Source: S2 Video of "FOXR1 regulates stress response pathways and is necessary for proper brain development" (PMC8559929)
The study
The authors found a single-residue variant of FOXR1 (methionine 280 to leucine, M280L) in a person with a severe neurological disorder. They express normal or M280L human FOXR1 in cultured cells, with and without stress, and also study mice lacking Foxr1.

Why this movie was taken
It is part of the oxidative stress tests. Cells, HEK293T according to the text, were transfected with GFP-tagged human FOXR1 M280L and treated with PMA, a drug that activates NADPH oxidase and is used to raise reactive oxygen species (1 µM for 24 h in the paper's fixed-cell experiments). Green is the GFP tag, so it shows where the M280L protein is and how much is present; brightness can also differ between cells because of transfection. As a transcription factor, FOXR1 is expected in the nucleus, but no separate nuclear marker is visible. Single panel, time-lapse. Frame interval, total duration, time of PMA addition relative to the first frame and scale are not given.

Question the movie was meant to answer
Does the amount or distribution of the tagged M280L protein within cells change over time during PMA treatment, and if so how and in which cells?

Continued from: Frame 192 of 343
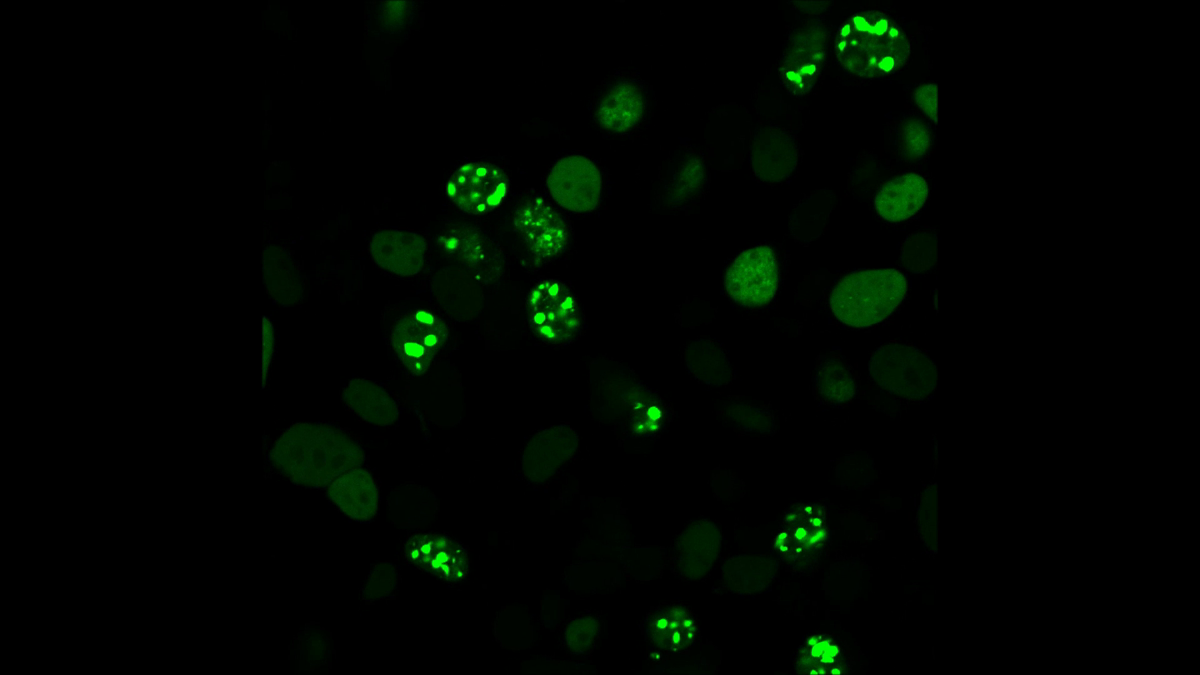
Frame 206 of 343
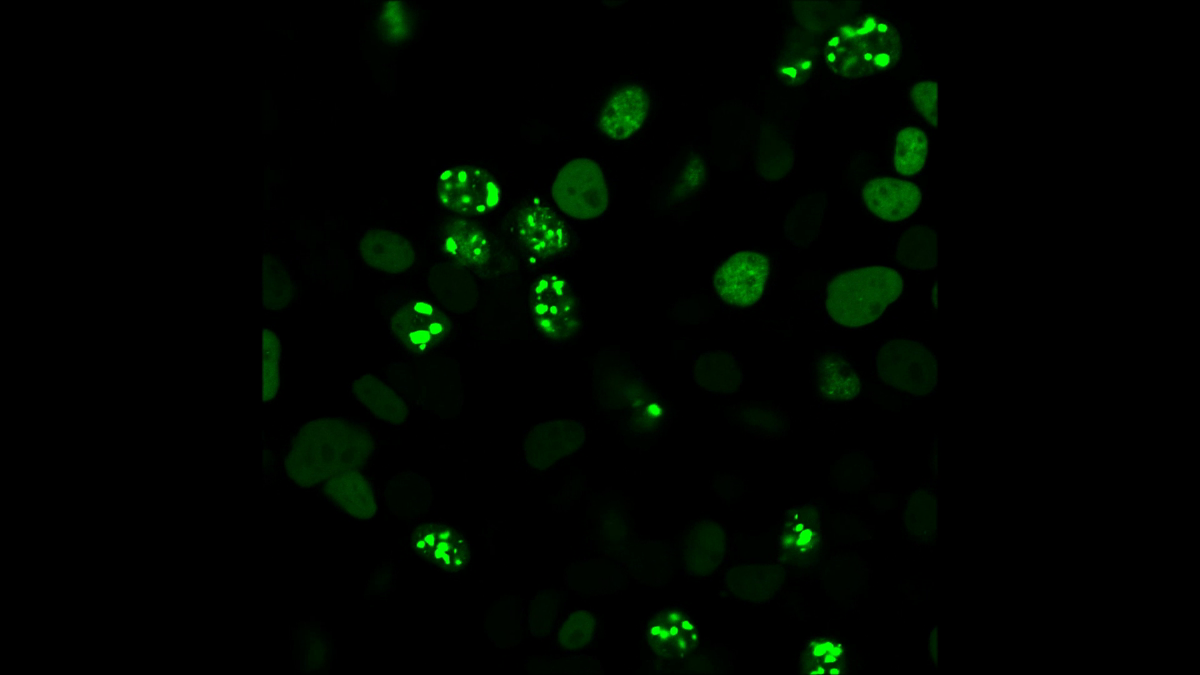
The two daughter cells keep diverging in stage. In the left one, M280L goes from scattered dots to a brighter, more continuous oval zone with a few foci inside, as continuing nuclear import would produce, while the large residual clump compacts and comes to lie against that zone. In the right daughter, many fine dots give way to fewer, larger ones, and the small dots outside the presumed nucleus also become fewer and bigger, so coarsening probably proceeds in the cytoplasm too.

The former rod retracts its tapered tip and rounds up. Its foci are carried together, and the small tip focus now sits almost against the large clump; nuclear shape change may thus promote contact, but fusion is not shown.

The narrowing partner abruptly drops from several foci to one, and the lower-right nucleus also shows fewer. Loss is possible, but this pace also fits movement out of focus. Two bright nuclei grow more speckled. At the upper right, the daughter that had sunk out of focus has probably risen back as a bright, only finely mottled nucleus beside its smooth sister, so division alone does not bring on large foci.

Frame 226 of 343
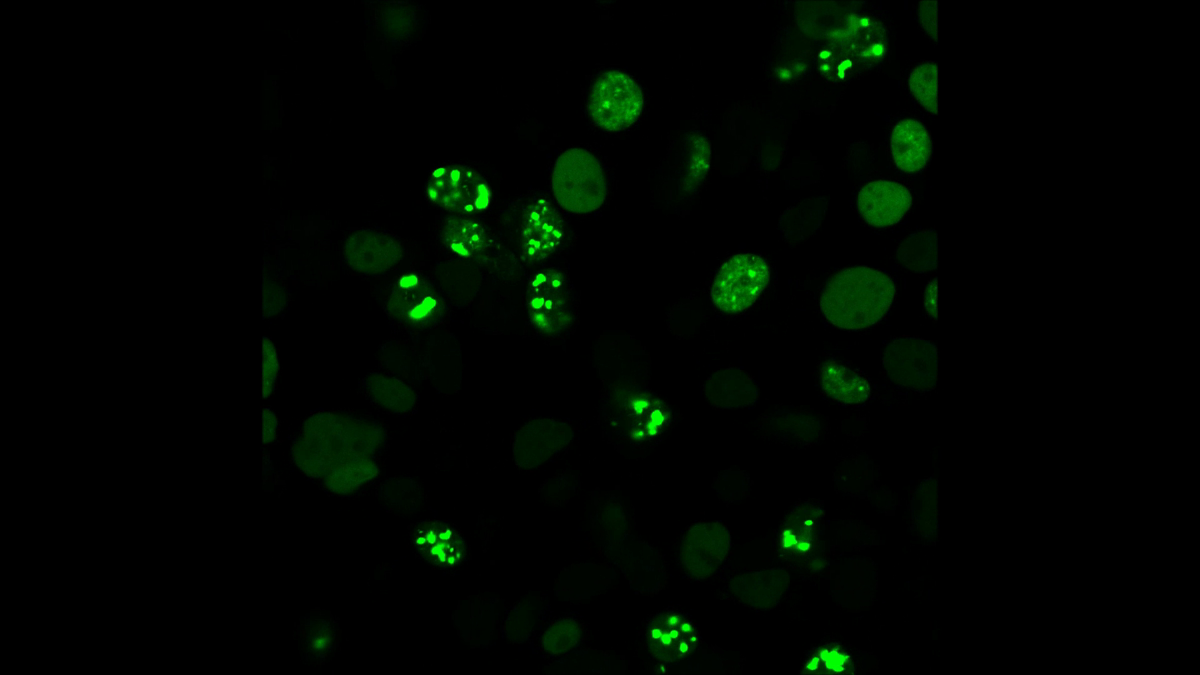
Merging now has its clearest example. In the former rod, M280L's right-hand focus first touches the large lower clump, then joins it through a short neck and settles into one thick bar, leaving two main bodies where there were three. The contact happens early and the bar then smooths without rounding up, as expected of viscous condensates relaxing slowly; sticky aggregates compacting together are still possible. The small tip focus fades during this, either absorbed or out of focus.

The narrowing partner regains several bright foci over the interval, so its earlier drop to one was mostly focal drift, not loss.

Clustering also advances in cells at earlier stages. The bright nucleus right of centre turns its mottling into distinct foci, and the one at the top sharpens a few specks as it rounds up. The right daughter keeps discrete foci, while the left retains its edge clump and has small dots trailing into its cytoplasm. The smooth nucleus beside them, with its nucleolus-like gaps, remains even, so susceptibility still differs between neighbours.

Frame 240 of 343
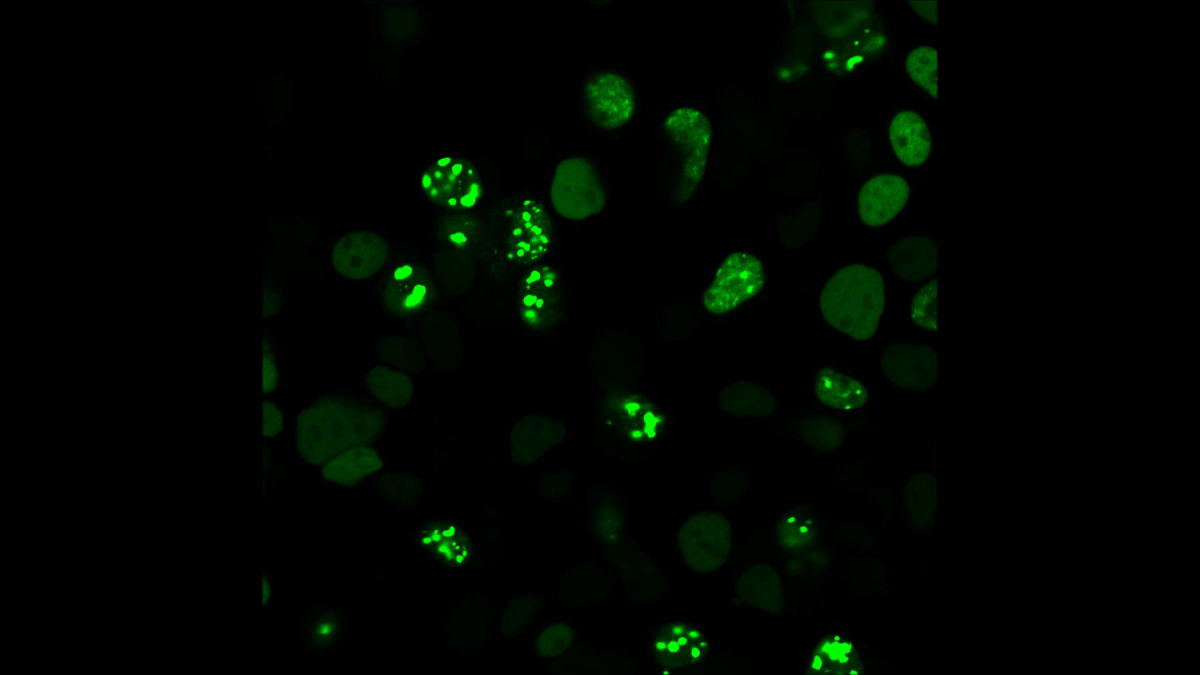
M280L is mostly holding its clustered state, which suggests that mature foci relax slowly. In the former rod, the two main bodies persist and the merged lower one stays bar-shaped, with no further rounding. A simple low-viscosity droplet would probably round up, so very viscous, gel-like or aggregated material fits better.

The right daughter keeps many separate foci. The left dims from a mottled zone with several foci to one compact clump in weak haze. Some dots may have joined the clump, but the sharpest loss comes late, as the top and upper-right nuclei also blur or lose foci, so focal drift probably explains much of it. The lower-right nucleus's fall to a few small dots is equally uncertain.

The nucleus beside the top one emerges as a long, curved body, probably by moving into focus, and its M280L is finely granular without large clumps. The large nucleus at right that lost its specks changes shape and becomes tapered yet remains even, with its nucleolus-like gaps visible, so nuclear deformation does not bring the clusters back.

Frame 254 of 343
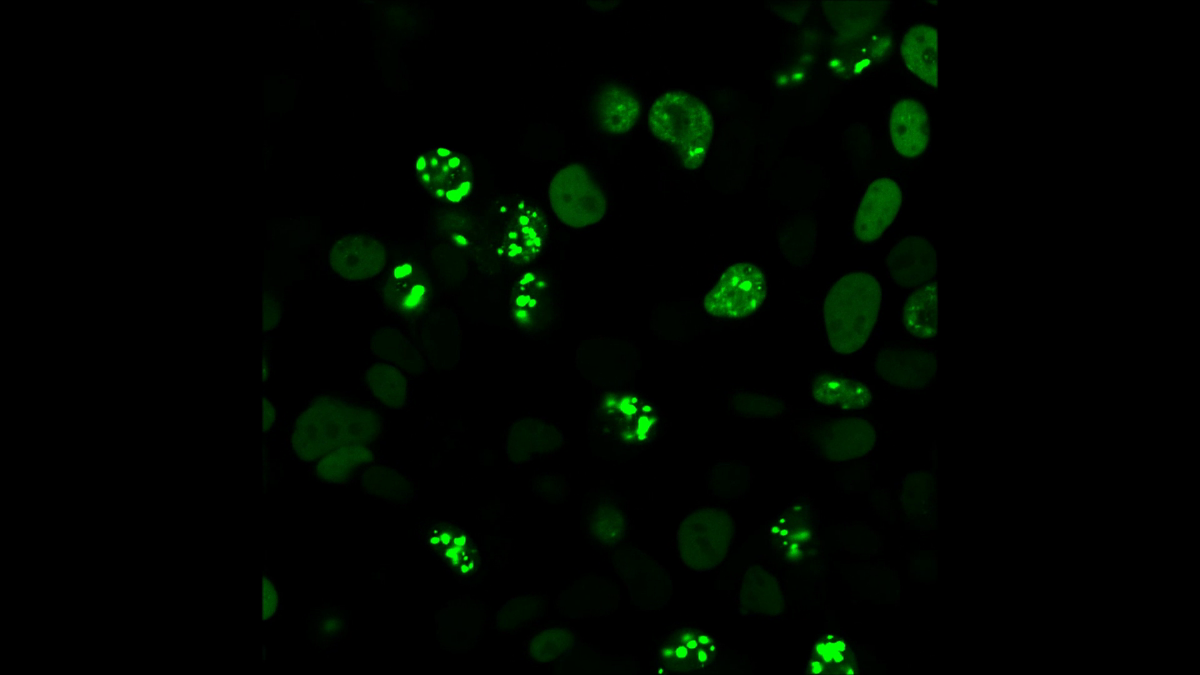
M280L begins forming large foci in another cell, the curved nucleus near the top. As its body broadens and its tail shortens, specks appear in the tail, then one brightens into a distinct focus while the rest stays finely granular. Granular M280L can thus coarsen locally rather than all at once, although more of this nucleus is also coming into focus. The bright nucleus right of centre rounds up as its mottling resolves into a few stronger foci.

The lower-right nucleus quickly regains several foci, so its earlier fall to a few dots was mostly focal drift. The same caution applies to the left daughter's shrinking clump and the top nucleus's blurring.

The former rod keeps two elongated bodies with no obvious rounding, further supporting very viscous, gel-like or aggregated material. The right daughter retains separate foci, including some at its margin. At right, the once-speckled nucleus and a daughter of the upper-right division both lengthen yet stay even, while another nucleus moving in at the right edge carries many foci, so the response remains cell-specific.

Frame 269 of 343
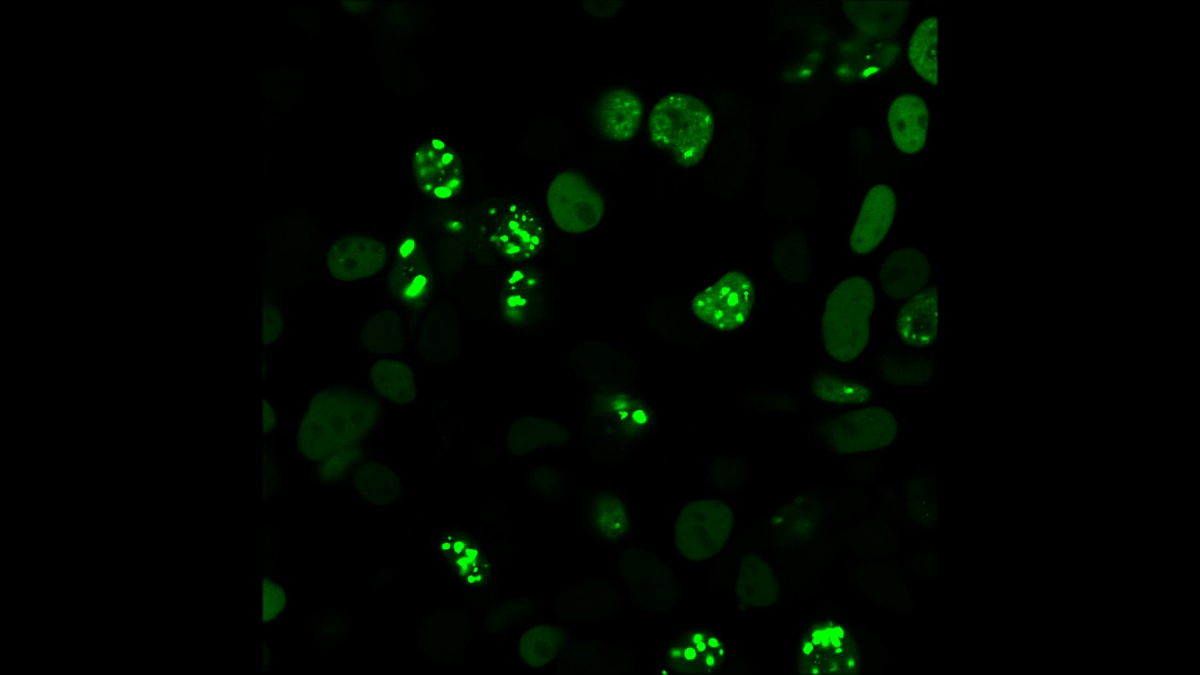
M280L keeps coarsening in nuclei that were still at an intermediate stage. The bright nucleus right of centre steadily turns the last of its mottling into separate, rounded foci, yet keeps a substantial diffuse pool, so clustered and soluble protein coexist. The curved nucleus near the top draws in its tail and becomes compact. Its specks now dot the margin as well as the former tail, with the interior still granular.

The focus-bearing nucleus that has moved in at the right edge gains brighter dots along its lower rim. Beside it, the nucleus that lost its specks earlier stays even and sharply outlined, so its early clustering probably reversed. The nucleus at the upper-right edge also becomes finely speckled.

The former rod lengthens again and its two bodies move slightly apart without splitting or rounding, as stiff, slowly relaxing material would. Near the centre and at lower right, two clumped nuclei lose many foci together in one quick step, which points to a focal shift, not dissolution. Several bright nuclei remain smooth.

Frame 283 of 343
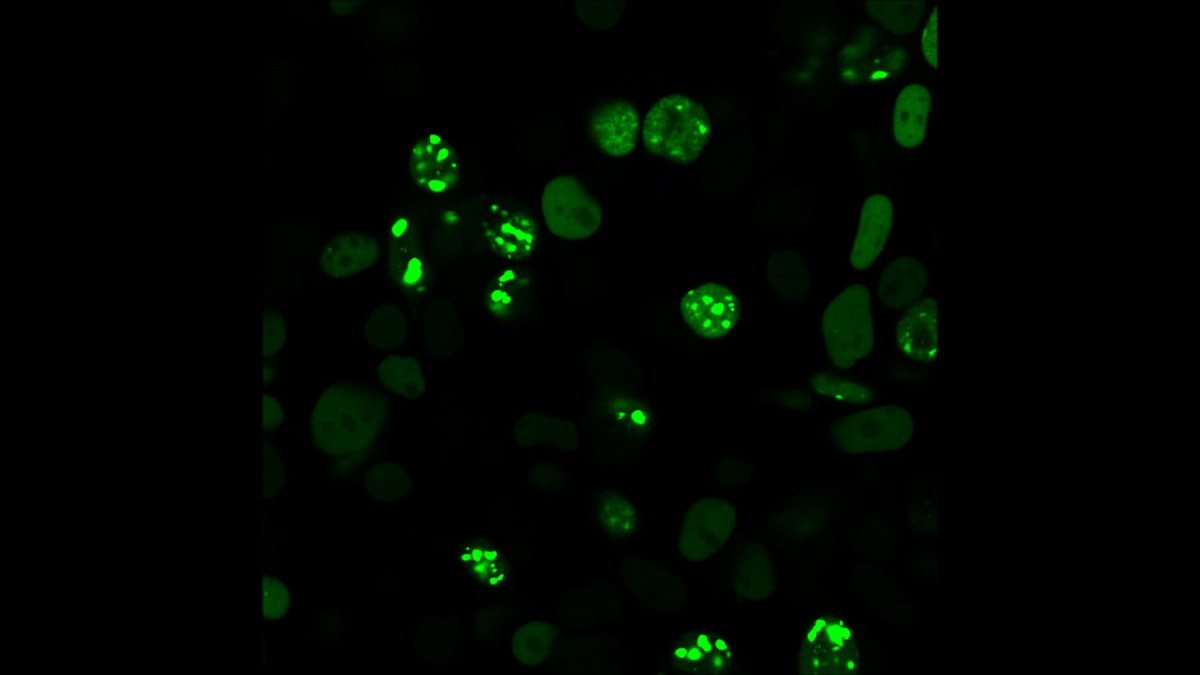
M280L clusters crowd together in the right daughter. Several separate foci in the middle of its nucleus come into line early as one elongated, branched chain that persists through the interval without rounding, while small dots remain around it. Foci that stick on contact but barely relax again would suggest very viscous, gel-like or partly aggregated material, although the links may be adhesion or overlap and fusion is not shown.

In the former rod, the lower bar becomes a two-lobed clump rather than a sphere. It may have bent, turned or taken up a small neighbouring focus, so this adds little to the case for merging.

The curved nucleus near the top finishes rounding up and loses its notch. M280L remains granular there, with a few rim foci and no single dominant clump. The bright nucleus right of centre also rounds up and keeps both its foci and its diffuse pool. The once-speckled nucleus at right instead becomes angular and pointed, but stays nearly even, so changing shape still does not predict clustering. Spots fading in two lower-right nuclei could reflect focal drift.

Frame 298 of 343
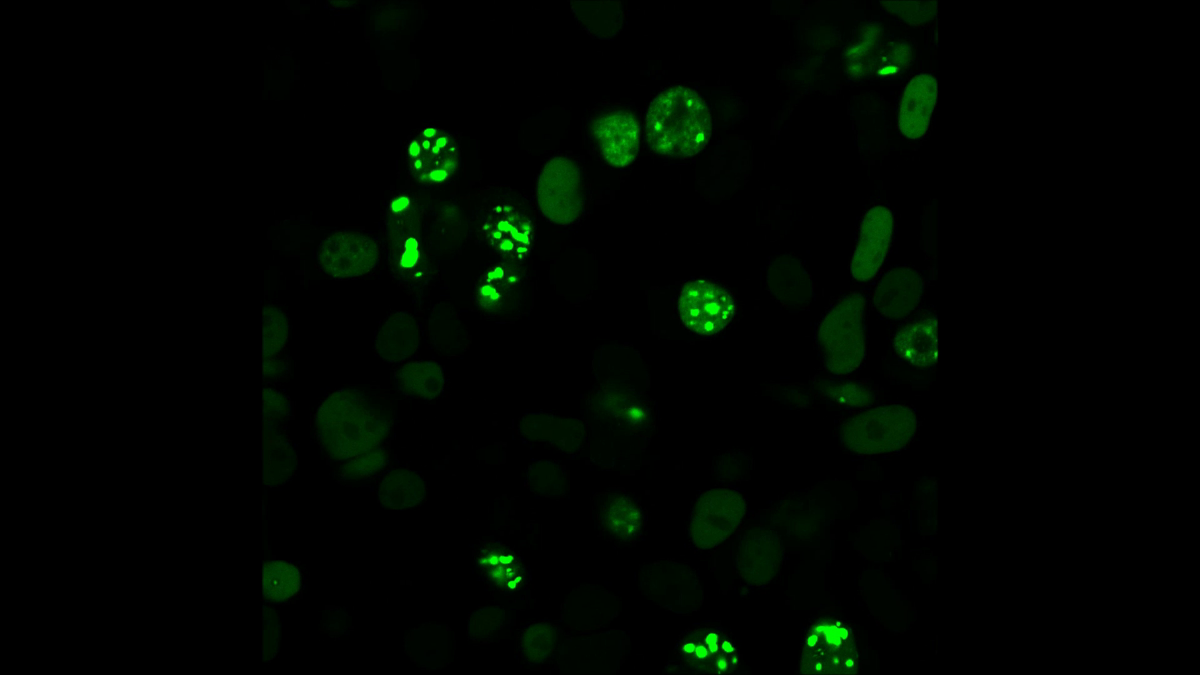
M280L is largely holding its clustered state, with contact between foci still outpacing relaxation. In the right daughter, the branched chain bends and thickens as nearby foci come to lie against it, yet it does not round up, and smaller dots persist around it. The former rod's lower clump likewise keeps two lobes joined at a waist, so its material probably relaxes very slowly, as a gel or partial aggregate would.

At the left edge, an otherwise even nucleus gains a single small focus midway through the interval and keeps it. This could be clustering just starting in a previously smooth cell, though the nucleus is also moving further into the field.

The smooth nucleus beside the right daughter narrows to an oval and stays even. The left daughter's clump fades gradually and the compact clump below centre blurs abruptly at the end; focal drift could explain both, so neither shows dissolution.

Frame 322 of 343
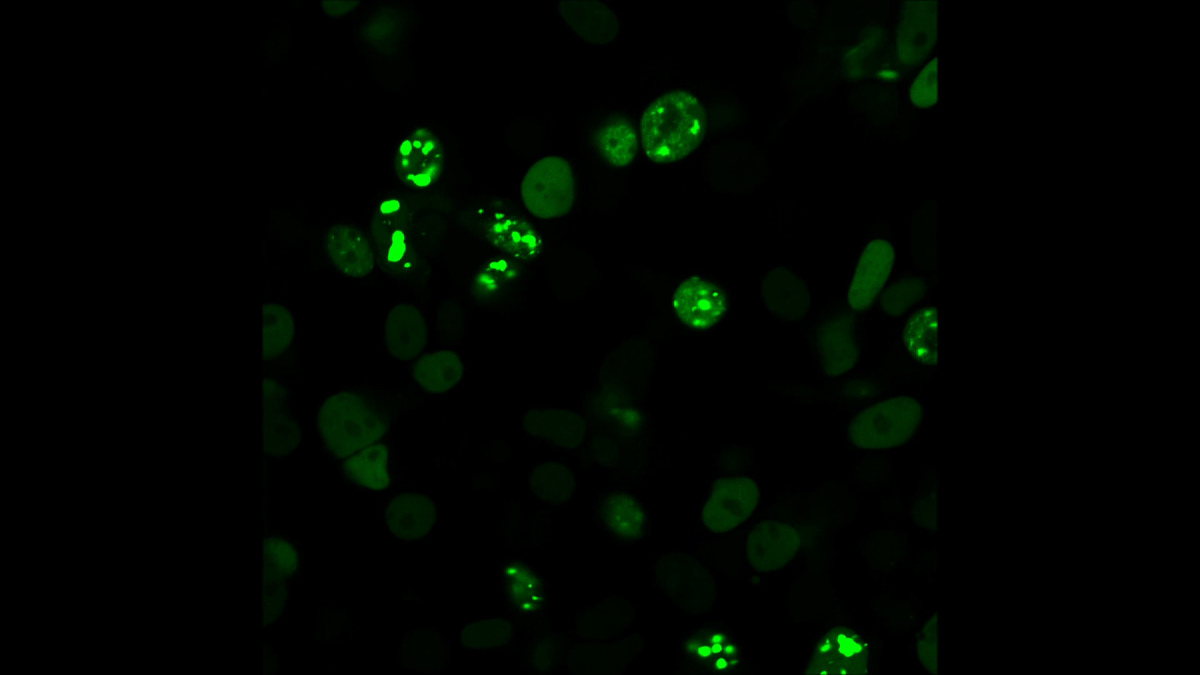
M280L foci now look more like separate bodies that stick and shift than fully fused ones. As the right daughter's nucleus elongates into a tilted oval, its chain loosens into shorter pieces and single foci spread along its length. Much of the chain was probably adhering or overlapping foci, although turning of the nucleus could also separate them in view.

Other foci do stay joined. In the round nucleus above the former rod, lower rim foci gradually connect into one irregular body as the nucleus narrows, and the bottom-right nucleus gathers its upper clumps into a larger mass. The former rod's two-lobed clump still keeps its waist, consistent with gel-like or aggregated material.

The two-nucleolus-like, dim nucleus left of the rod shows a few sharper specks, perhaps early clustering. The left-edge nucleus no longer shows its single focus, so that was not a secure onset. Several foci near the centre and bottom blur together, probably from focal drift, while the smooth nucleus beside the right daughter rounds up and remains even.

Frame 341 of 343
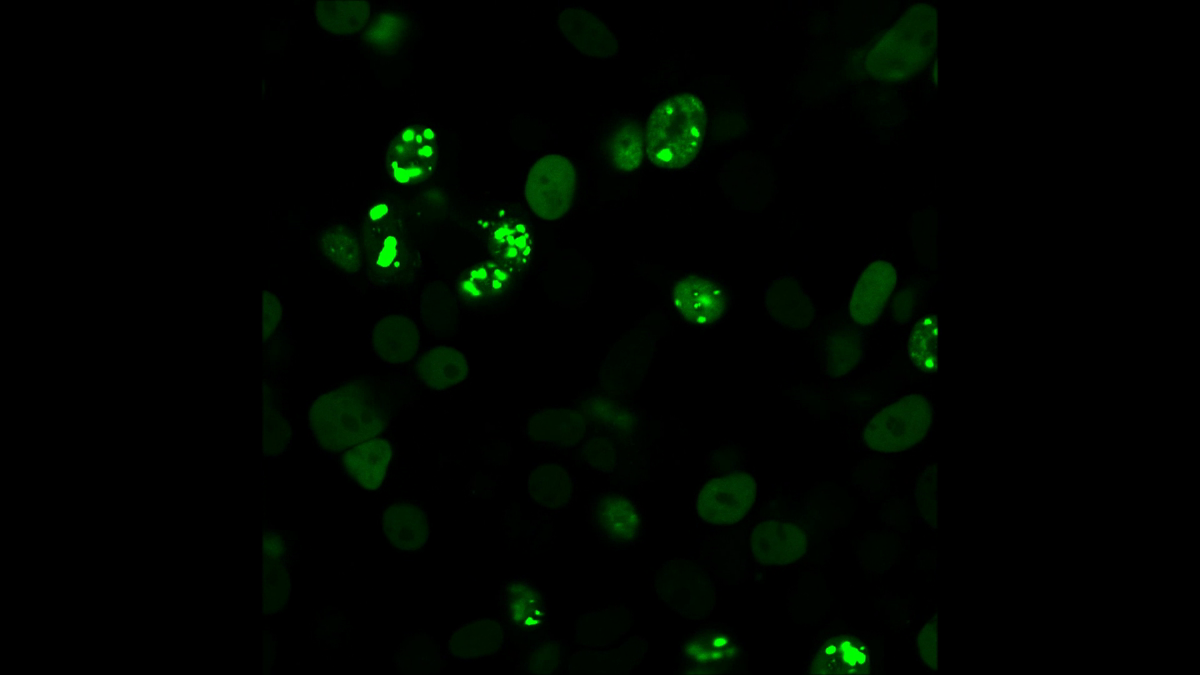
M280L ends the movie still strongly clustered in a subset of cells. The right daughter's nucleus rounds up from its tilted oval, mostly early in the interval, and its foci crowd into a compact mass of closely packed but distinguishable bodies, while several dots remain outside the presumed nucleus. Nuclear shape thus sets how tightly the foci pack, and contact alone does not fuse them. The former rod's clump still keeps its waist, and the round nucleus above it keeps its joined rim body, both fitting gel-like or aggregated material.

The clumped nucleus just below the right daughter gains several sharp foci over the interval while those at the bottom blur, so focus or cell movement probably explains much of both changes.

Smooth nuclei, some fairly bright, stay even with nucleolus-like gaps to the end, and the dimmest nuclei remain unclustered. So M280L redistributes into foci mainly in cells that hold a good deal of it, but not in all of those. Without an untreated or normal-FOXR1 comparison, neither PMA nor the variant can be called the cause.

